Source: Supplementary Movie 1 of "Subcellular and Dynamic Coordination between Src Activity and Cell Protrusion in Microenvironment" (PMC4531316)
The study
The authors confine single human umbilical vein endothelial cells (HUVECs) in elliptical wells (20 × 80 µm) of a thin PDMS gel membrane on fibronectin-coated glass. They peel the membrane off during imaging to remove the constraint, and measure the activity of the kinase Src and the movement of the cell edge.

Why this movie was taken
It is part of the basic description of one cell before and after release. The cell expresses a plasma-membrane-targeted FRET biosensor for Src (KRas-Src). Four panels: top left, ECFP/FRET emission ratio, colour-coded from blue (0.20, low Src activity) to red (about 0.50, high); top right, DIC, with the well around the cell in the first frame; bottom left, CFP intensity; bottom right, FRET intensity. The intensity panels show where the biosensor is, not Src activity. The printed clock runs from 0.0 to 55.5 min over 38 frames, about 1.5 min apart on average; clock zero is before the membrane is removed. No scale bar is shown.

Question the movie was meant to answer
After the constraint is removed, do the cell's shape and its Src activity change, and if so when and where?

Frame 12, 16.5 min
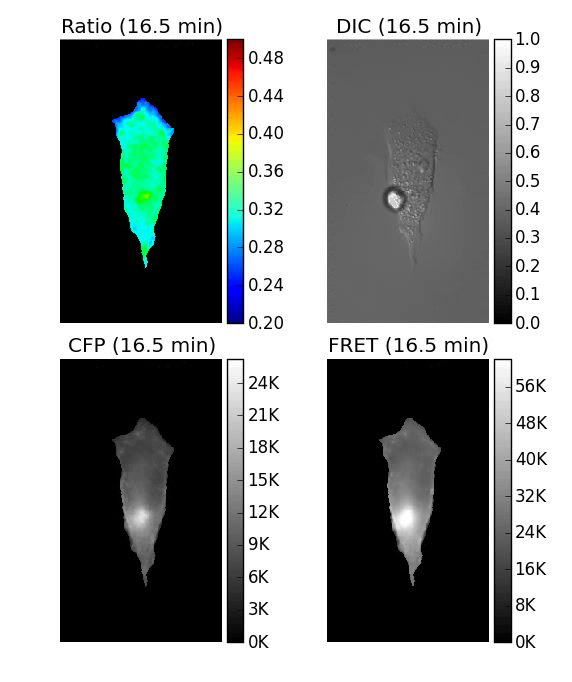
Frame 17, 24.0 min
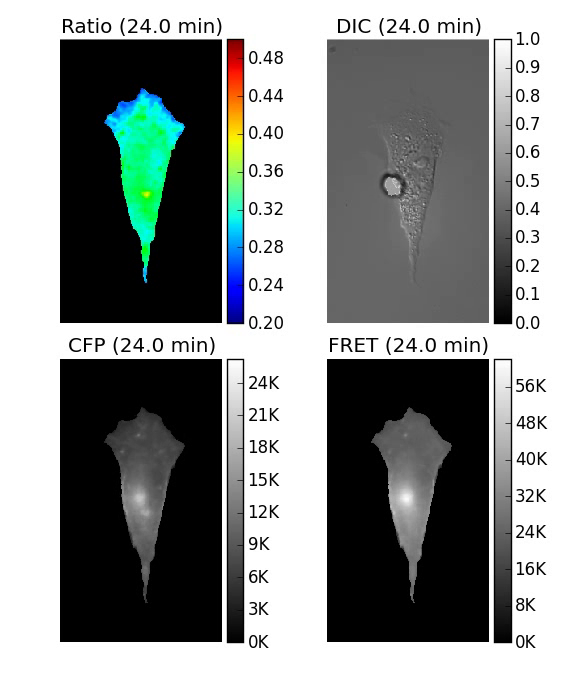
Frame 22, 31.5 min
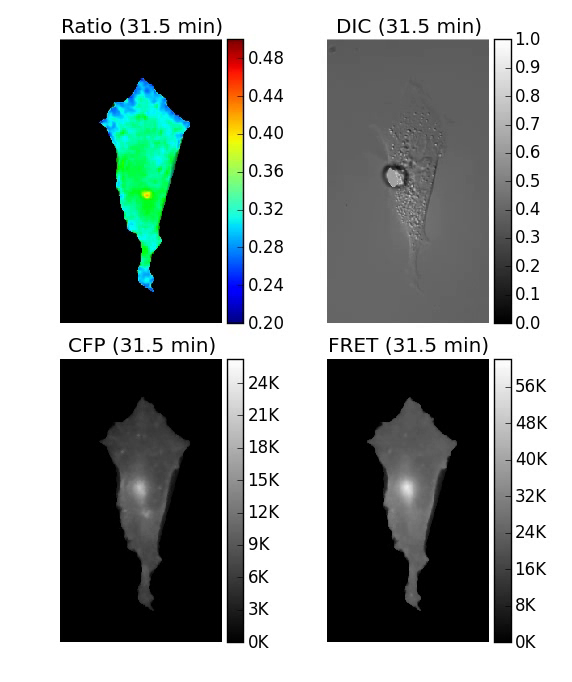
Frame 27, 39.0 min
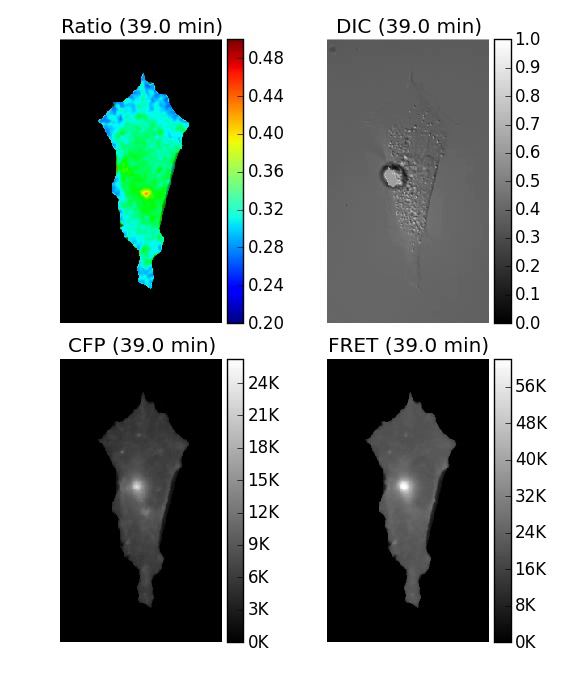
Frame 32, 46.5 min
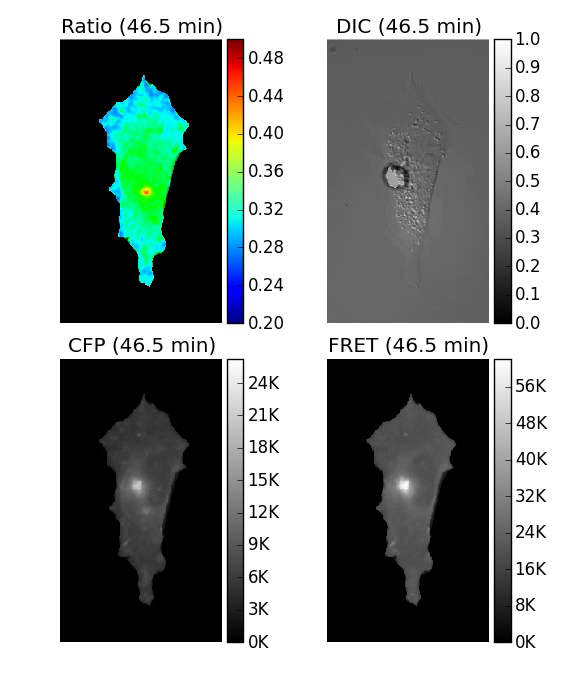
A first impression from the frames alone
New protrusions repeatedly carry a low Src ratio at three kinds of site. Seen: the sheet margin, tail lobe and flank lobes read about 0.21-0.31 as they form, beside a body at about 0.31-0.35. From 37.5 min parts of the body are as dim as the sheet yet read higher. Established: Src at adhesions is usually linked to promoting protrusion, so a local peak might be expected. Inference: Src may act mainly in the body or in older adhesive membrane, phosphatases may dominate at fresh edges, or newly delivered membrane may carry sensor that is not yet phosphorylated. Edge movement between sequential CFP and FRET exposures, or background error, could give the same sign.

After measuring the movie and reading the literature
Newly spread cell edges read low Src
When an endothelial cell is freed from its mould, all seven patches of glass it newly covers (front sheet, tail tip, side lobes) show a lower Src sensor reading than its body; this is mostly the paper's own headline result, and without a dead-sensor control it is not settled how much of it is real Src activity.

After release this endothelial cell spreads a broad sheet at one end, a small lobe at its tail and, later, lobes along its sides. The first reader noticed that each carries a low Src reading. The pixels agree: 7 of 7 newly covered regions read 7-19% below the old body, and 6-12% below old body pixels of the same brightness, in every measurable frame. Two qualify 'as they form': the right-low flank and the tail start only 1-3% low and fall afterwards. The tail lobe reads 0.254 beside a thin neck at 0.328. The ratio panel's colours do not follow the printed bar, so values read by eye understate the contrast; my linear-hue decode is itself an inference.

The tests that would settle the cause, a phosphorylation-dead sensor, simultaneous exposures and raw background, cannot be run on these files. Movement between exposures is not the main cause: retracting and still edges are low in both movies, although the fastest edges are lowest. Brightness matters more. Within the old body the ratio rises with intensity, weakly in movie 1 and strongly in movie 2. In movie 2, a second, non-polarized cell, 8 of 8 sectors are low raw, but after brightness matching 7 of 8 are low by 3-10% and one is 2% high; a single offset, as large as the local CFP signal, removes nearly all of the pooled deficit. I hold that a real local difference is somewhat more likely than not in movie 1 and unproven in movie 2. That it is Src activity, and why, is untested.

The new areas recover partly and then plateau. Lateral diffusion near 0.18 um2/s should mix away leftover unphosphorylated sensor, so a standing step suggests local maintenance, a substrate difference outside the well, or optics (inference).

The paper's title result is this phenomenon: low Src at the front of polarized cells (Figs 1, 4, 5) and at several protrusions of non-polarized cells (Figs 6, 7). Fig 5A plots later recovery, and the new-membrane idea is in the Discussion. Left unsaid are this cell's tail and flank lobes; the text says the rear did not fall, yet Fig 1C shows a blue tail tip. I first thought the old front membrane argued against Src falling before protrusion. The repeat test does not bear that out: the band rises only with the whole body and dips relative to it at release, and movie 2's old rim falls.

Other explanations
1. Brightness- or background-dependent ratio (subtraction, thickness, autofluorescence). For: movie 2 flattened by a CFP offset of 22.5-24.5 grey, though that is about the whole new-membrane CFP signal (23-30); body ratio follows brightness. Against as sole cause in movie 1: 7 of 7 regions low after matching, neck/lobe contrast. Sole cause in movie 1 about 30%; largest part in movie 2.
2. Edge motion between exposures. For: fastest edges lowest in both movies (-0.078, -0.126). Against: retracting edges still -0.051 and -0.113. Sole cause under 5%.
3. Freshly delivered, unphosphorylated sensor. For: front and flanks lowest at birth, partial recovery. Against: plateau, lateral diffusion, and right-low and tail regions that start near normal and fall later. About 5-10% as main cause.
4. Substrate outside the well (glass that touched the comb-polymer-treated membrane). For: low zone stays near the old footprint. Against: part of the low tail region lies inside the well outline in movie 1. About 15%; would also be a real Src difference, so overlaps the best explanation.
5. Bleaching or focus: body ratio stable 0.33-0.34 (bar decode) while FRET falls 117 to 83 after 18 min; not the cause.

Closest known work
Nearest: PMC4531316 (opened, source): same cell, same finding at the front, and at multiple protrusions of non-polarized cells. Left as new: only that this polarized cell's tail and flank lobes do it too, and that much of movie 2's contrast follows brightness.
PMC7000222 (opened at passages): Fyn sensor, U2OS; activity inversely related to membrane motility but higher near the periphery. Related trend; different kinase, sensor, unconfined cells.
PMC2517613 (opened at passages): raft-targeted Lyn-Src, HeLa, EGF; high Src clusters near the periphery. Opposite sign, different domain and stimulus.
PMC8418531 (opened, beginning): ratio artefacts at thin edges from background and noise; supplies the main rival, no Src.
PMC4935953 and PMC5567257 (opened at passages): focal-adhesion kinase sensors; KRas-SFK under flow; no protrusion deficit in the passages read.

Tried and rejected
Nearest-RGB colour decode failed; replaced by hue, then linear hue. Sequential-exposure motion rejected as main cause in both movies. Blebs at frame 6 as a fourth site: no newly covered pixels, not testable. Fixed-band plot for movie 1 interior mostly empty; redone with a simple band. Straight-line CFP/FRET fits unstable in new areas, not used. My earlier argument that the front band's rise contradicts the paper's 'Src falls first' is withdrawn: relative to the body the band dips at release, and movie 2's rim falls.

